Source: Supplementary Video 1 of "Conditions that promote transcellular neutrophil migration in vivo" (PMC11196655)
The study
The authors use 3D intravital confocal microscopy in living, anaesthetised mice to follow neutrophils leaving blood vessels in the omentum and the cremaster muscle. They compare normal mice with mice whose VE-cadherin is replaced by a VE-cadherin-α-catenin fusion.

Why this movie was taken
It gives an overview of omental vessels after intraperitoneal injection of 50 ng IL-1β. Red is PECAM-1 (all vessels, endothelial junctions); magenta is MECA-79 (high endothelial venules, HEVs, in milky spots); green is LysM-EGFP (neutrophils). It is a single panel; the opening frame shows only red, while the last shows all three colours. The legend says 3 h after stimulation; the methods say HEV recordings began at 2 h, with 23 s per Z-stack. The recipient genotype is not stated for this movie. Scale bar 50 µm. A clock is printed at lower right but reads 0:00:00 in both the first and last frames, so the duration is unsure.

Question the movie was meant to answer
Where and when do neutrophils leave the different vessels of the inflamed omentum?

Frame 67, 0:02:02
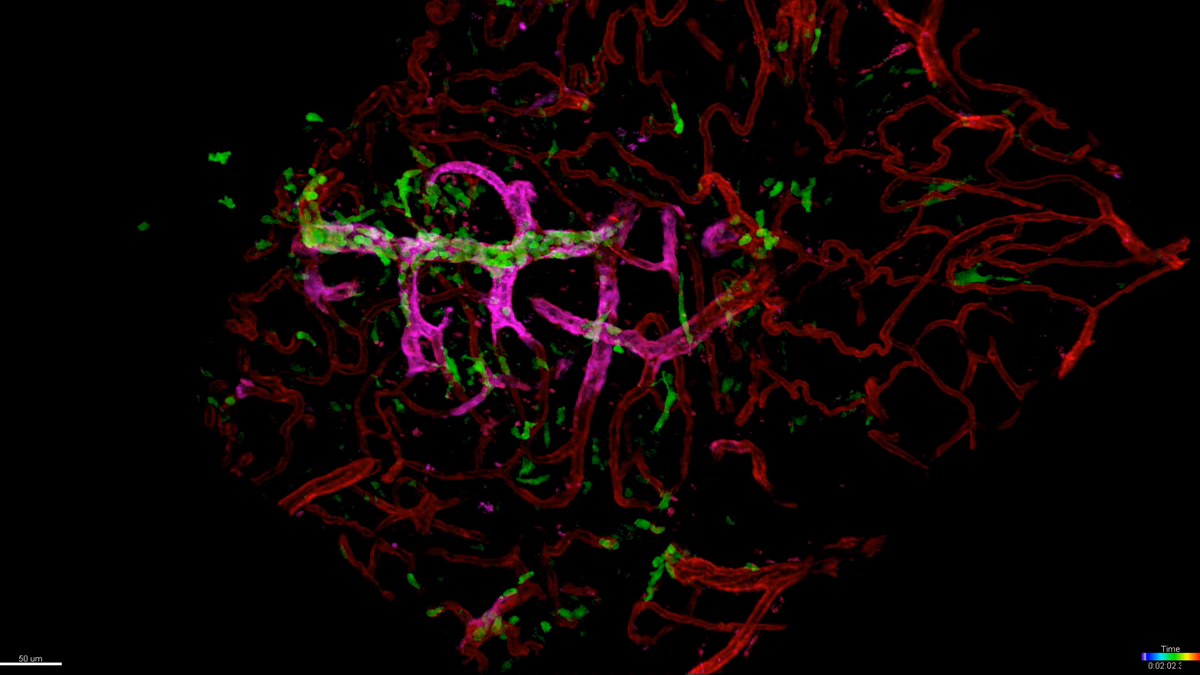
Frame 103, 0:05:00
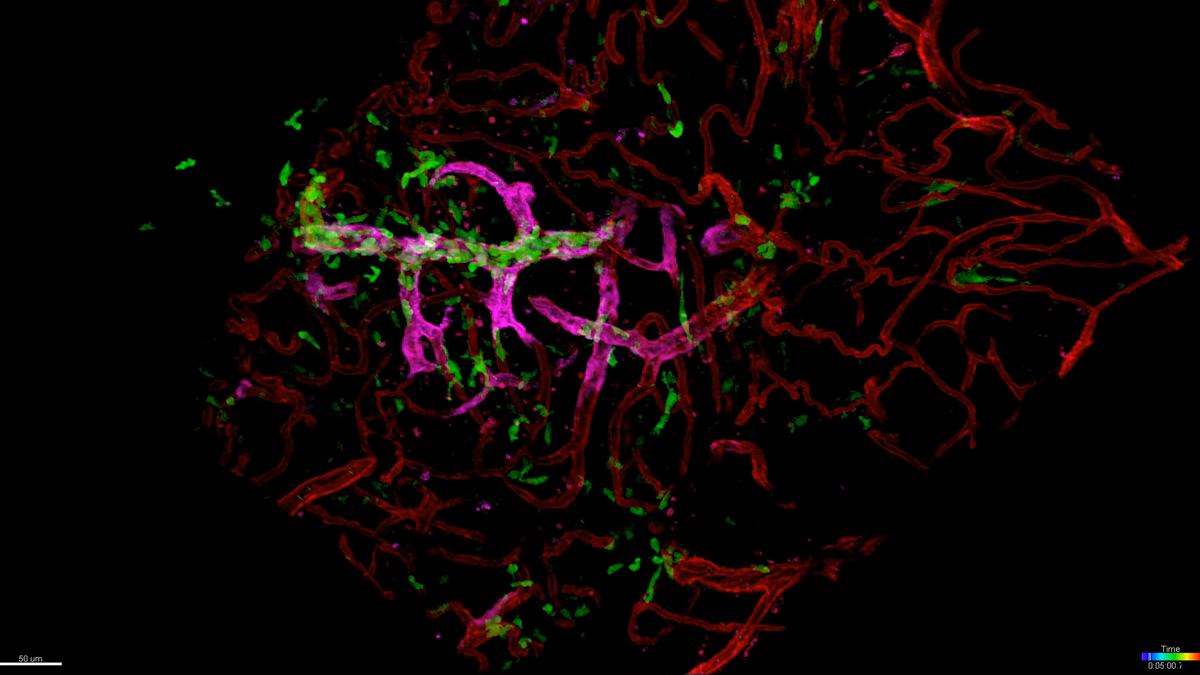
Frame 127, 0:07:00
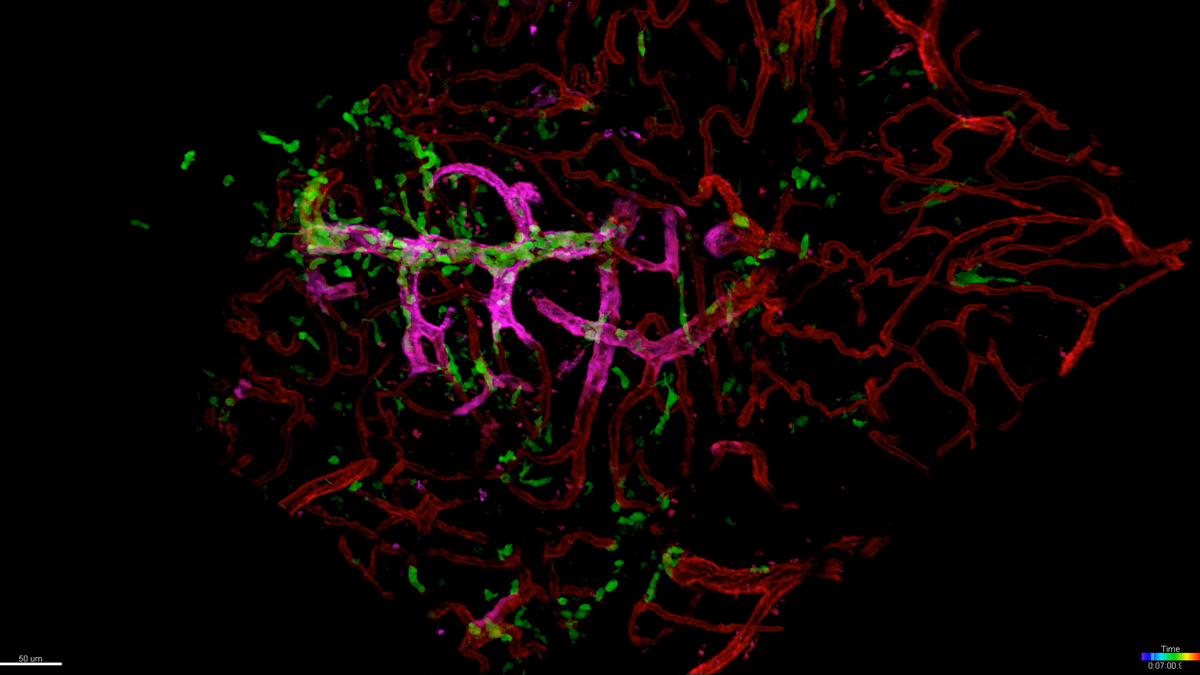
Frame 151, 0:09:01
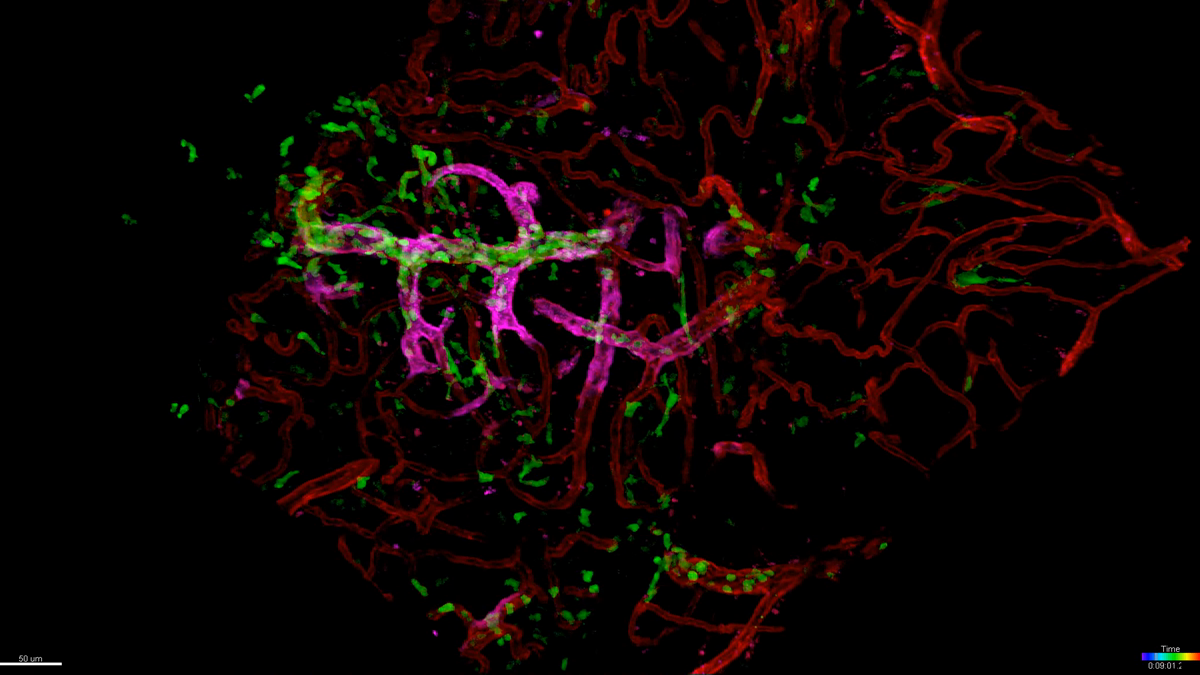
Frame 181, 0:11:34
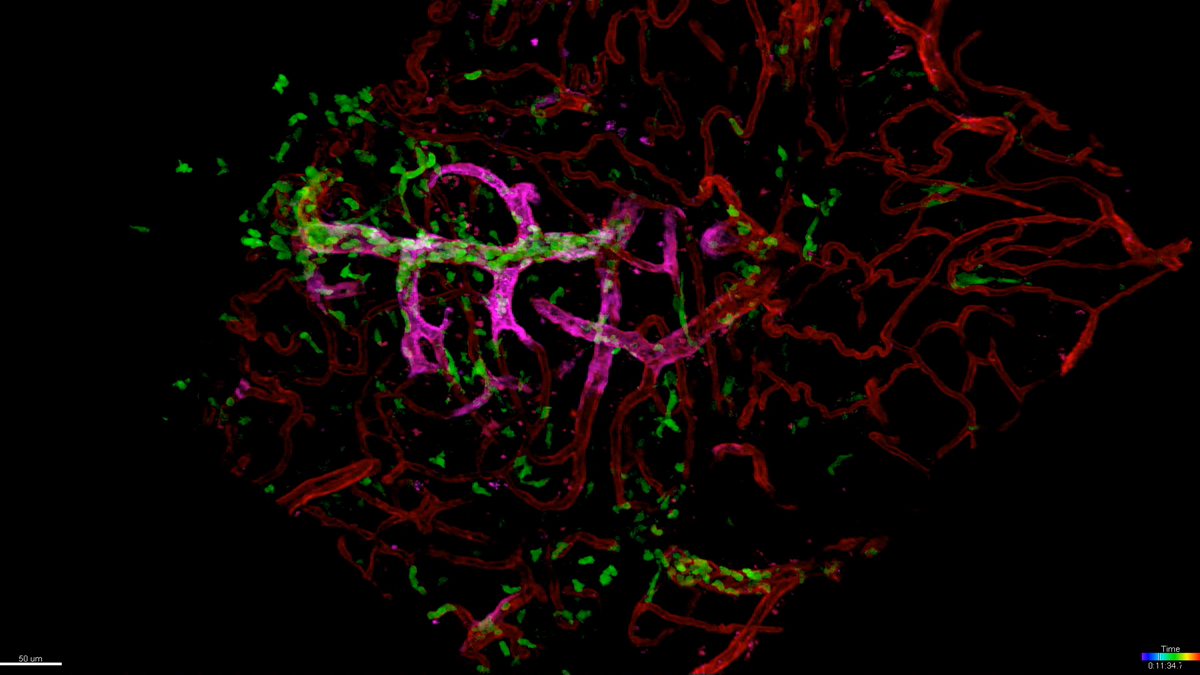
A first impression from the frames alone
The strongest, most even HEV labelling marks a segment that holds few neutrophils. Seen: when EGFP is first shown, neutrophils pack the trunk, including its MECA-79-poor end. The arch has continuous, strong MECA-79 but is almost empty. Cells line up in its limb nearest the trunk around frames 201-255, then it largely clears by frame 477. Known: MECA-79-reactive sugars support L-selectin tethering, but firm arrest also needs integrin ligands, chemokine and suitable flow. Inference: the arch may be poorly perfused, have different shear, or lack arrest signals. Its transient cells may have crawled in from the trunk instead of being captured from blood. If so, HEV identity and capture capacity can separate within one connected network.

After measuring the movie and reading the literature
Bright HEV side branch holds few neutrophils
In one inflamed mouse omentum, a side branch strongly stained for the vessel marker MECA-79 holds far fewer neutrophils than the wider vessel it joins, but the other eight stained branches also hold fewer on average, and how brightly a branch is stained does not tell how full it is.

Neutrophils enter the inflamed peritoneum largely through omental high endothelial venules, marked by MECA-79. The first reader saw a strongly marked arch that is almost empty beside a packed trunk.

What cannot be tested comes first. No other movie shows MECA-79, flow was not recorded, arrest ligands were not stained, and a projection cannot always tell cells inside a vessel from cells above it. This is one field.

The contrast is real. The arch reads 132 in MECA-79 and the trunk 77, yet mean neutrophil coverage is 20% against 78%, and the arch is below half the trunk at 19 of 19 time points. The mid arch fills from 1% to 31% around frames 198-246 and falls to 7%. Magenta does not hide the cells: at equal brightness the trunk is 75% covered and arch parts 10-20%, although arch cells are somewhat dimmer.

Much of the framing fails. The arch is second brightest of nine HEV branches and not the most even. Its load is in the middle: all 9 of 9 branches average less than the trunk. Across them brightness and load are unrelated (rho 0.02, p=0.97), though nine branches cannot exclude a moderate relation. One dim branch, the blob, goes from 0% to 57%, with a peak of 91%. The MECA-poor end looks packed (50%), but its surroundings are 45% green, so only the first time point (46% against 15%) suggests cells inside.

The cautious reading is that the trunk is exceptional and MECA-79 brightness does not rank the branches. That local shear, cell supply or arrest signals decide retention is inference. Poor perfusion alone is doubtful: the stain was injected into blood, and although a capillary loop beside the arch tip fills lastingly from frame 102, the arch was empty before that. Masking of label at injection remains possible. Crawling from the trunk cannot be judged with images about 2 min apart.

Fig. 4a is mixed: a MECA-poor junction carries green signal, but a bright U-shaped vessel also contains cells. The paper measures neutrophils outside HEVs. PMC4785224 already reports intraluminal neutrophils in PNAd-negative omental venules and a need for E-selectin and Mac-1. What is left is a branch-level case of a known principle. The raw 23 s stacks with a luminal tracer, and a second network, would decide.

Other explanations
1. RESTRICTED FLOW INTO THE ARCH. For: a capillary loop beside its tip goes from 13% to 56-85% green from frame 102 and stays there (image-to-image correlation mostly 0.5-0.8), suggesting a lasting plug. Against: the arch was nearly empty before the loop filled and fullest while it was filled; MECA-79 was injected i.v., so blood reached the arch at labelling. Whether the loop feeds the arch is unresolved. About 25%.

2. ANTIBODY ACCESS OR MASKING: MECA-79 was given i.v. after stimulation; adherent neutrophils could have lowered trunk label. For: trunk label is patchy (variation 0.76). Against: no pixel relation of label and green within the trunk (r -0.13 to 0.11); but cells move, so masking at injection stays possible. About 20% as contributor to the brightness ranking; it would not explain the occupancy gap.

3. BLOCKING BY THE STAIN. Against: 3 ug did not lower peritoneal neutrophils (Fig. 4e); stemB is brighter and holds more. About 5%.

4. HIDDEN NEUTROPHILS. Against: matched-brightness test. For: arch cells are dimmer. About 5%.

5. FASTER EXIT from the arch instead of less capture. Mid-arch halo reads 5 to 18, then 10%; limb 1-9%; trunk 15-32%. Halos include passers-by: weak evidence against. About 10%.

6. CRAWLING FROM THE TRUNK. The kymograph shows cells near the trunk early, but also at the tip; at ~2 min steps cells cannot be linked. Cannot tell.

7. CHANCE ARRANGEMENT: one trunk in one field. A second network could show the reverse. Not excluded.

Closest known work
NEAREST, OPENED: PMC4785224 (passages), mouse omental HEVs in LysM-eGFP mice with TNF. Same: tissue and marker; it reports intraluminal neutrophils in PNAd-negative postcapillary venules at 1 h, and arrest needing E-selectin and Mac-1 as well as PNAd, so intraluminal load is already known not to equal PNAd. Different: HEV against non-HEV; I found no branch-by-branch comparison inside one MECA-79-positive network in the passages read (its figures were not viewed). Left as new: only that comparison, in one field.
- PMC9715433 (opened, passages): lymph-node HEVs have exit hot spots for lymphocytes. Other cell, organ and step. 
- PMC5438556 (opened, passages): leukocyte adhesion is segmental, ascribed to endothelial programming more than hemodynamics. General principle. 
- PMC9827561, PMC10503216 (openings only): patchy ICAM-1 and hot spots; ICAM-2 and crawling against flow. 
- PMC7156918 (opening only): CXCL1-positive cover cells recruit neutrophils to omental clusters.

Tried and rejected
- Inverse relation of MECA-79 and load: a check gave rho -0.58, p=0.015, but counted the trunk as four segments. With 13 segments rho -0.20, p=0.51; with 9 independent branches 0.02, p=0.97. Rejected. 
- 'MECA-poor end packed inside': weakened by its halo (50% against 45%). 
- 'Arch uniquely bright, even or empty': rejected. 
- Hidden cells, threshold and drift: do not remove the contrast. 
- Label masking within the trunk: no sign, not excluded at injection. 
- Crawling direction: unresolved. 
- Searches for lymph-node venular-tree papers: no direct match.

